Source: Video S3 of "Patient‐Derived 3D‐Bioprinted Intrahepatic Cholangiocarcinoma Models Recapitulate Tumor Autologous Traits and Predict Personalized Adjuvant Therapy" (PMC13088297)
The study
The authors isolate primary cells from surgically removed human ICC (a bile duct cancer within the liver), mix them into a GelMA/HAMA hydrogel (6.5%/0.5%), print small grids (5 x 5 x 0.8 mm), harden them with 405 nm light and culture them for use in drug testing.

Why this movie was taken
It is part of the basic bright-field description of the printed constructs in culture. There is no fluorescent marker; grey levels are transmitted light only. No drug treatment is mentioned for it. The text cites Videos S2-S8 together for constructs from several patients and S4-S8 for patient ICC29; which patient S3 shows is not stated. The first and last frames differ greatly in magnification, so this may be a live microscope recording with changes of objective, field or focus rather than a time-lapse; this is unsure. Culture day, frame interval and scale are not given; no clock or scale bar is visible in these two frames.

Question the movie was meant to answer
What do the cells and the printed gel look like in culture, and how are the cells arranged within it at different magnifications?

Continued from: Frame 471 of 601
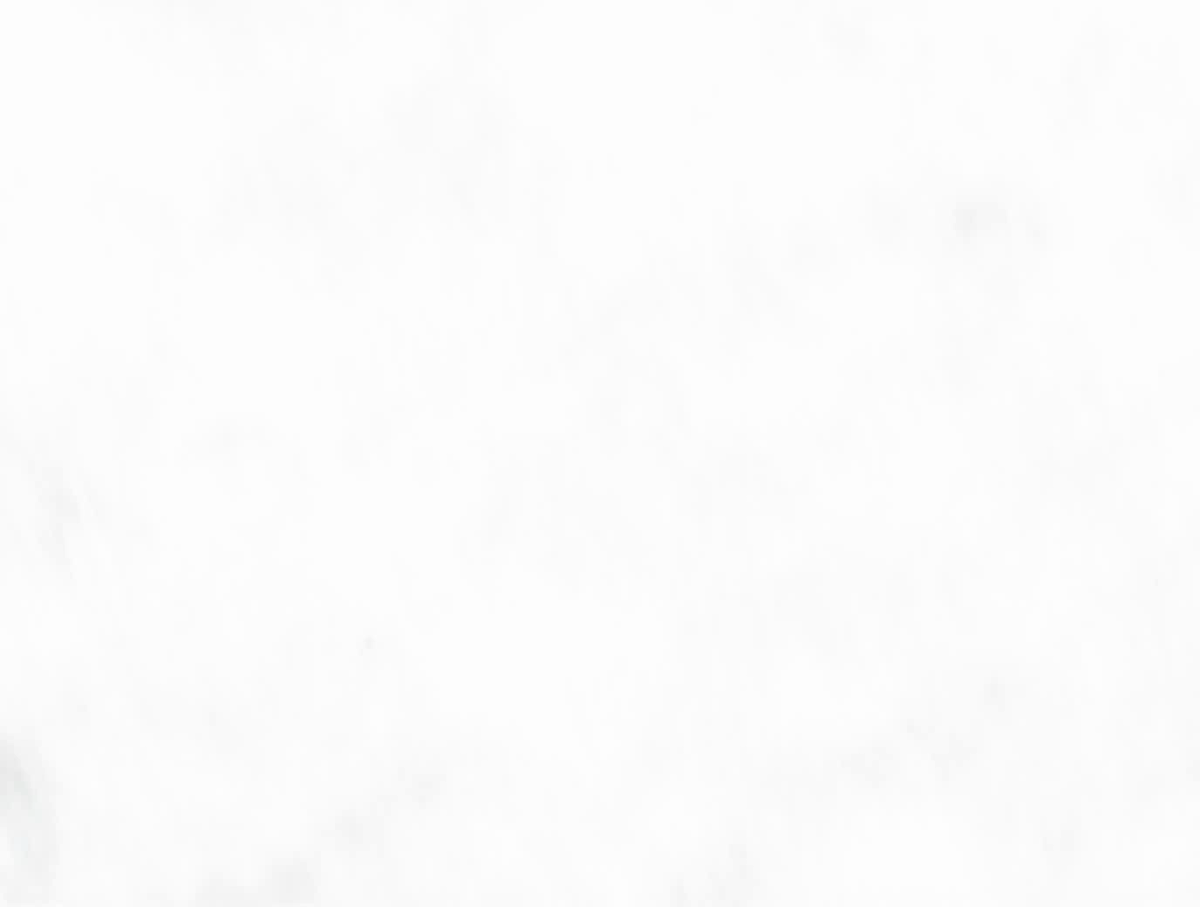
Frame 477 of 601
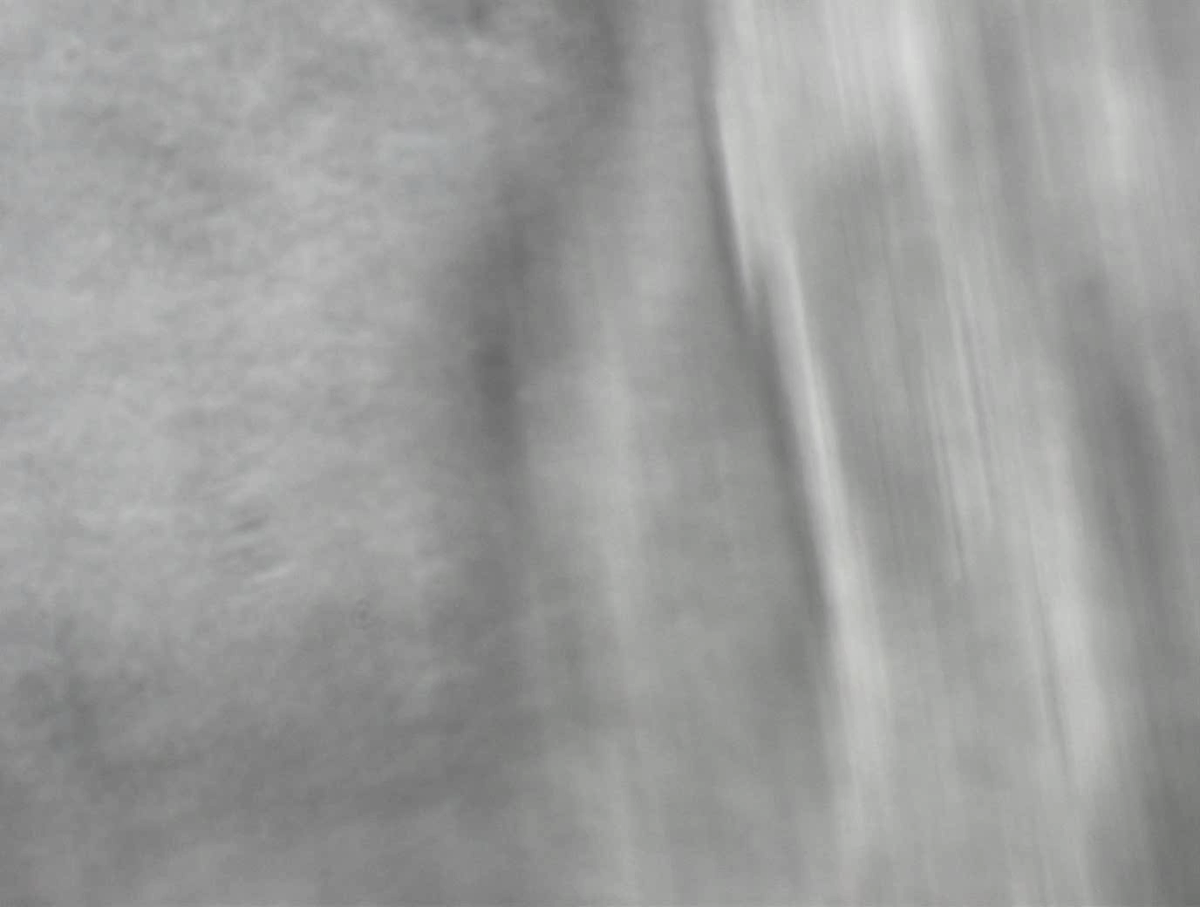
The printed tumour tissue comes back into view as exposure falls, with no sign that it changed. Gel that was hidden by glare reappears within six frames, so the whiteness was overexposure and not cell-free space, as suspected.

Two textures now meet. One side is finely mottled, probably gel interior still out of focus; the other carries long, nearly parallel streaks beside a soft, layered edge. Streaks this long, straight and parallel are most likely out-of-focus material smeared by stage motion, with the mottled side perhaps a remnant carried over by video compression. They should not be counted as folded gel, aligned tumour cells or stromal fibres.

No cell or cluster can be identified, and the lobed body is not recognisable.

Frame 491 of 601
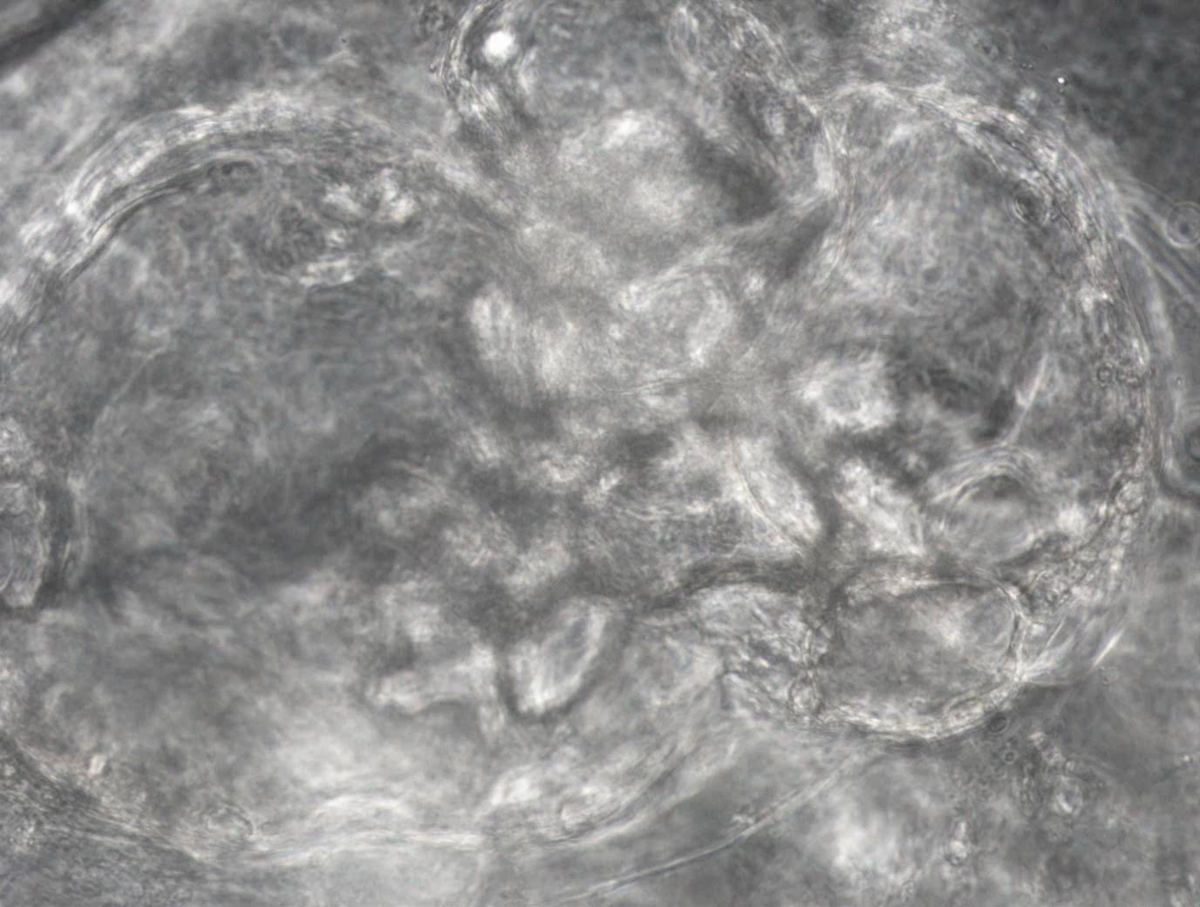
The printed tumour tissue did not grow or reorganise here; the stage moved quickly, smearing small objects into matching parallel dashes, then the large multilobed body came into focus again, twice as large as in the previous view. Its lobes, core and bright wall features match the earlier body, so it is the same structure.

The body's boundary is not a single thin line. It is a layered, fibrous-looking band, and along one side small rounded, granular bodies sit in a chain within it and around a neighbouring oval compartment. That strengthens the case for tumour cells lining or embedded in the wall of a multilobed, cyst-like cluster, perhaps with cell-deposited or compressed matrix. A gas bubble is now very unlikely, and plain gel folds explain the granular chain less well, though trapped debris could.

The lobes' mottled interior argues against simple, clear lumens, but material above and below also overlaps it. Without resolved nuclei or junctions, epithelium and viability remain unproven.

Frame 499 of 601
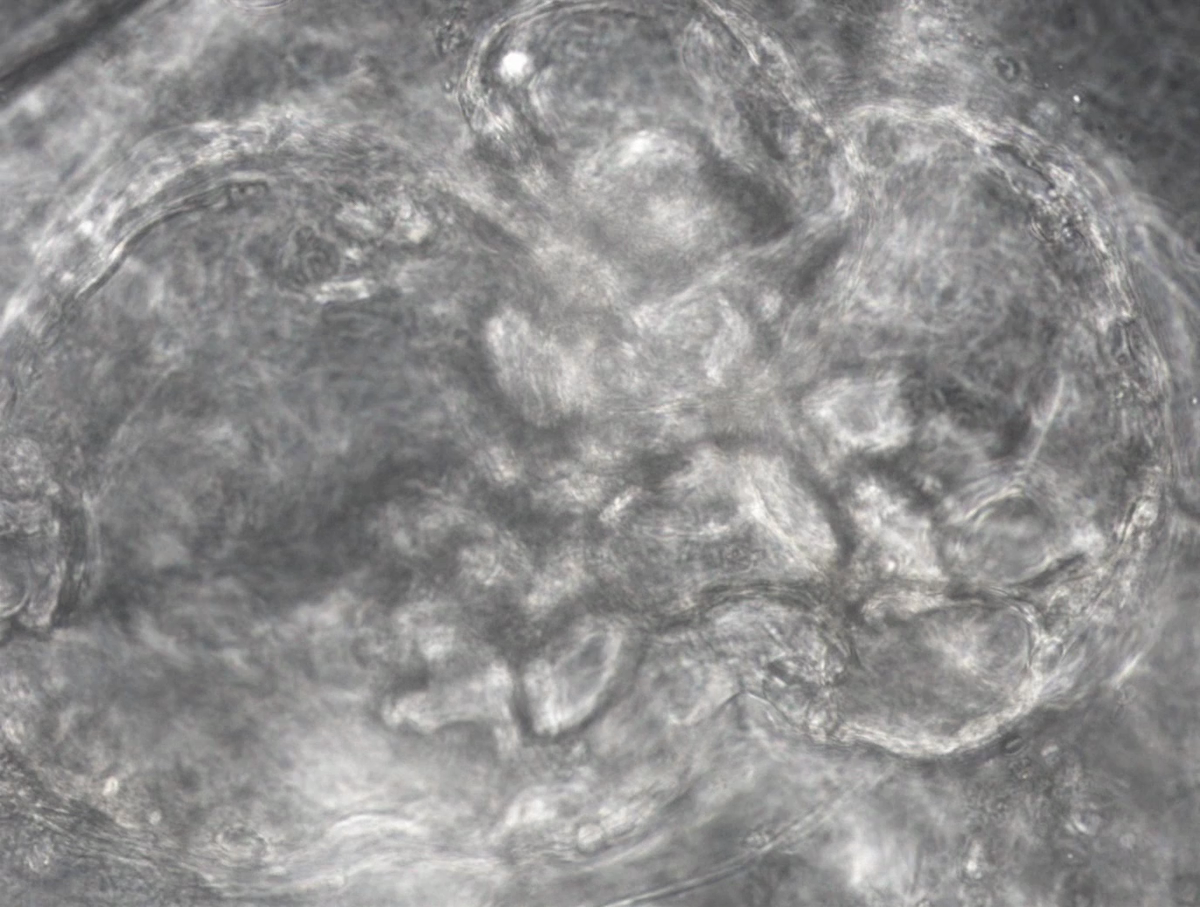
The printed tumour tissue does not grow or rearrange. The whole field drifts slightly as one and the focus shifts a little, bringing in the top of the upper lobe and showing that a thin, curved wall closes it there as well. The layered boundary of the right-hand lobe and the oval compartment stays continuous through this focus change, so it is probably a sheet or shell extending in depth rather than a single fibre or a shallow crease in the gel.

The small rounded bodies beside the oval compartment and along the nearby wall become less distinct, while other parts of the wall keep a beaded texture. They are probably separate cells or cell remnants lying at particular depths, so the chain in my last note should not be read as a continuous epithelial lining. A walled, multilobed tumour cluster with scattered cells at its rim still fits, but compressed gel with trapped debris also remains possible.

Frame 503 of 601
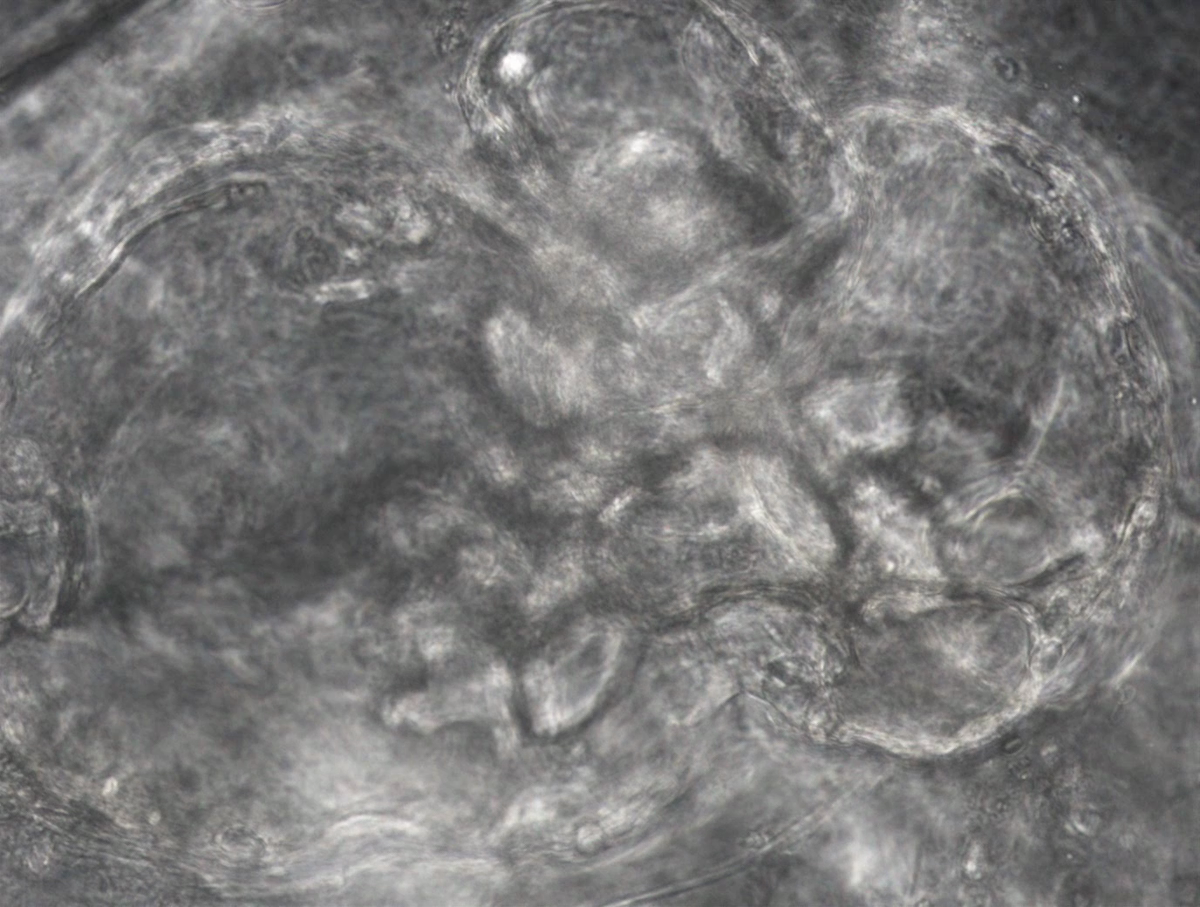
The printed tumour tissue does not visibly change over these few frames. The lobe walls, the oval compartment and the packed core stay in place and keep their outlines while the whole field dims slightly, so the darker lobes reflect exposure, not cells becoming denser or fluid being lost.

The small round bodies also hold still, including the bright one just inside the wall of the upper lobe. This is compatible with cells, droplets or debris fixed to the wall or held in gel, but the interval is too short to exclude slow drift in a fluid-filled lumen. The rim is sharp while much of the core remains as soft, pale patches, so the core compartments probably lie partly above or below this plane. Their lack of cell outlines here therefore does not count for or against tumour epithelium.

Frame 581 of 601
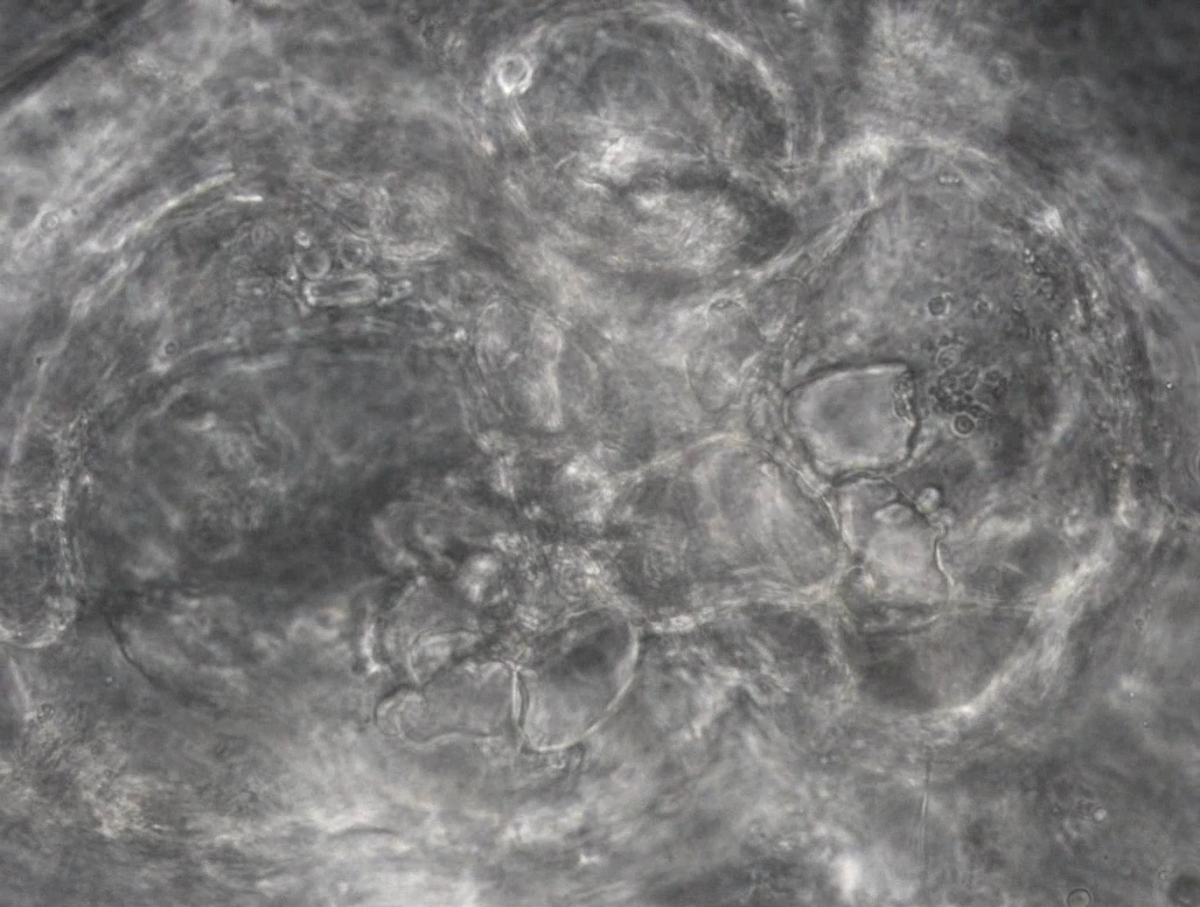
The printed tumour tissue does not grow or rearrange. The focus moves one way through the lobed body, returns to the earlier plane with every wall in place, then continues to the opposite side, where the rim softens and the core sharpens. This confirms that the core lay largely outside the previous plane.

The core now shows separate chambers with thin, curved or scalloped walls, two of them sharing a partition, so it is divided in three dimensions. Merging small cysts with very flattened tumour epithelium could produce this, but the walls still show no nuclei, and folded gel or a foam-like structure remains possible.

Beside the squarish chamber, small ring-like and granular bodies cluster within the right lobe. They could be tumour cells or cells shed into a lumen, as happens in other cystic organoids, or droplets. The bright body in the upper lobe becomes a ring as focus changes, so its brightness was lensing by a rounded object and says nothing about viability. The box-shaped body in the left lobe looks more like debris or a folded wall than a cell.

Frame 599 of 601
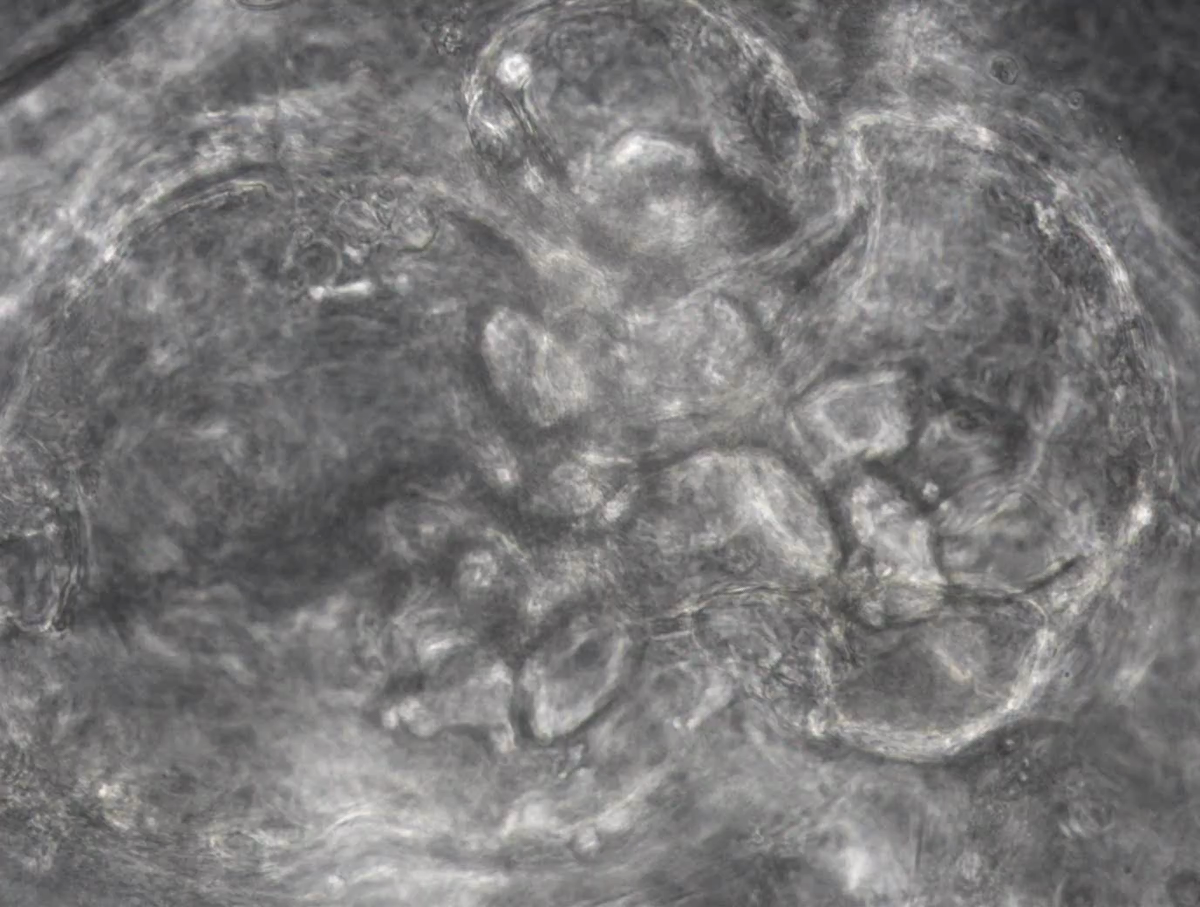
The printed tumour tissue does not grow or rearrange; the focus goes slightly deeper into the core, then swings quickly most of the way back to the rim plane, and the walls return in place. At the far depth the left lobe is bounded by a smaller, thin contour than its broad rim, as expected if a rounded shell narrows away from its middle, though an inner fold could look similar.

The small round bodies in the right lobe brighten together at that depth and disappear near the rim plane. They probably lie in a shallow layer on or near one face of the lobe rather than being suspended throughout it, like shed tumour cells or debris settled on a wall.

Close to the rim plane, a thin partition closes off an oval compartment at the lobe's lower end, beside a beaded, layered outer wall. A multi-chambered cystic tumour cluster therefore remains a reasonable reading, but without visible nuclei or a clear epithelial layer, folded gel with trapped cells is not excluded, and viability stays unknown.

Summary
Patient tumour cells are held in a crosslinked GelMA/HAMA lattice that bears its own weight, while its pores bring medium, and so oxygen and nutrients, to the strand surfaces. At frame 1 the lattice is intact and densely granular, with uneven pores. One multilobed body is already present at the junction between two pores, so it did not form during the movie.

The tissue shows no growth, division, migration or contraction in any interval. The movie follows one construct, and mostly that one body, through three changes of objective that enlarge it about 2.5-fold (before frame 101), twofold (before frame 313) and twofold again (before frame 491). Each change passes through black frames; the other losses and shifts are stage, focus or exposure changes. The recording is probably live and short, so this stillness says nothing about viability.

Focus sweeps (frames 121-255) separate round, refractile bodies at several depths. Higher magnification (frames 313-447), then the same body closer still (frames 491-599), shows thin-walled lobes around a core of packed compartments. A cystic tumour cluster is the more likely reading, because other recordings of the same study contain similar lobed, many-chambered bodies, but folded gel with trapped cells is not excluded.

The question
The movie answers the question partly. Gel architecture is clear: frame 1 shows fused strands around medium-filled pores, some narrowed or partly closed, with dense material throughout. Cell arrangement is less certain. At intermediate magnification (frames 197-313), round bodies, probably single cells or small clusters, lie scattered through the gel depth and near some pore edges, with a grape-like clump near the large pore; most show no protrusions. At the highest magnification (frames 491-599), the lobed body has layered, beaded walls, inner partitions and small round bodies at particular depths. No nuclei, junctions or definite epithelial layer are resolved, so cell identity, number and viability remain unknown. Frames 95-107 and 467-477 add little.

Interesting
First, the multilobed body may be a cyst-forming tumour cluster that keeps some bile duct character, perhaps made by merging cysts. Confidence is moderate: similar bodies recur in other recordings of the study, but a carried-over tissue fragment or folded gel could look similar. Confocal stacks with nuclear dye, KRT19, E-cadherin and ZO-1, a cell-free printed control and daily imaging from printing would test this.

Second, the lobe's boundary is a layered, fibrous-looking band (frames 491-599), which could be cell-deposited matrix or gel compressed by an expanding cluster. Confidence is low. Collagen IV and laminin staining, second-harmonic imaging and bead tracking could separate these.

Third, round bodies and a grape-like clump lie near pore edges (frames 197-313), which could reflect better survival near medium, settling, or debris; small bodies inside the right lobe (frames 581-599) could likewise be shed cells, since in cholangiocarcinoma organoids dying cells are often found in the lumen [PMC9688926]. Confidence is low, since edges are also easier to see. Live/dead, caspase-3, Ki-67 and hypoxia staining, measured against distance from the pore, would test it; a gradient could also affect drug responses.

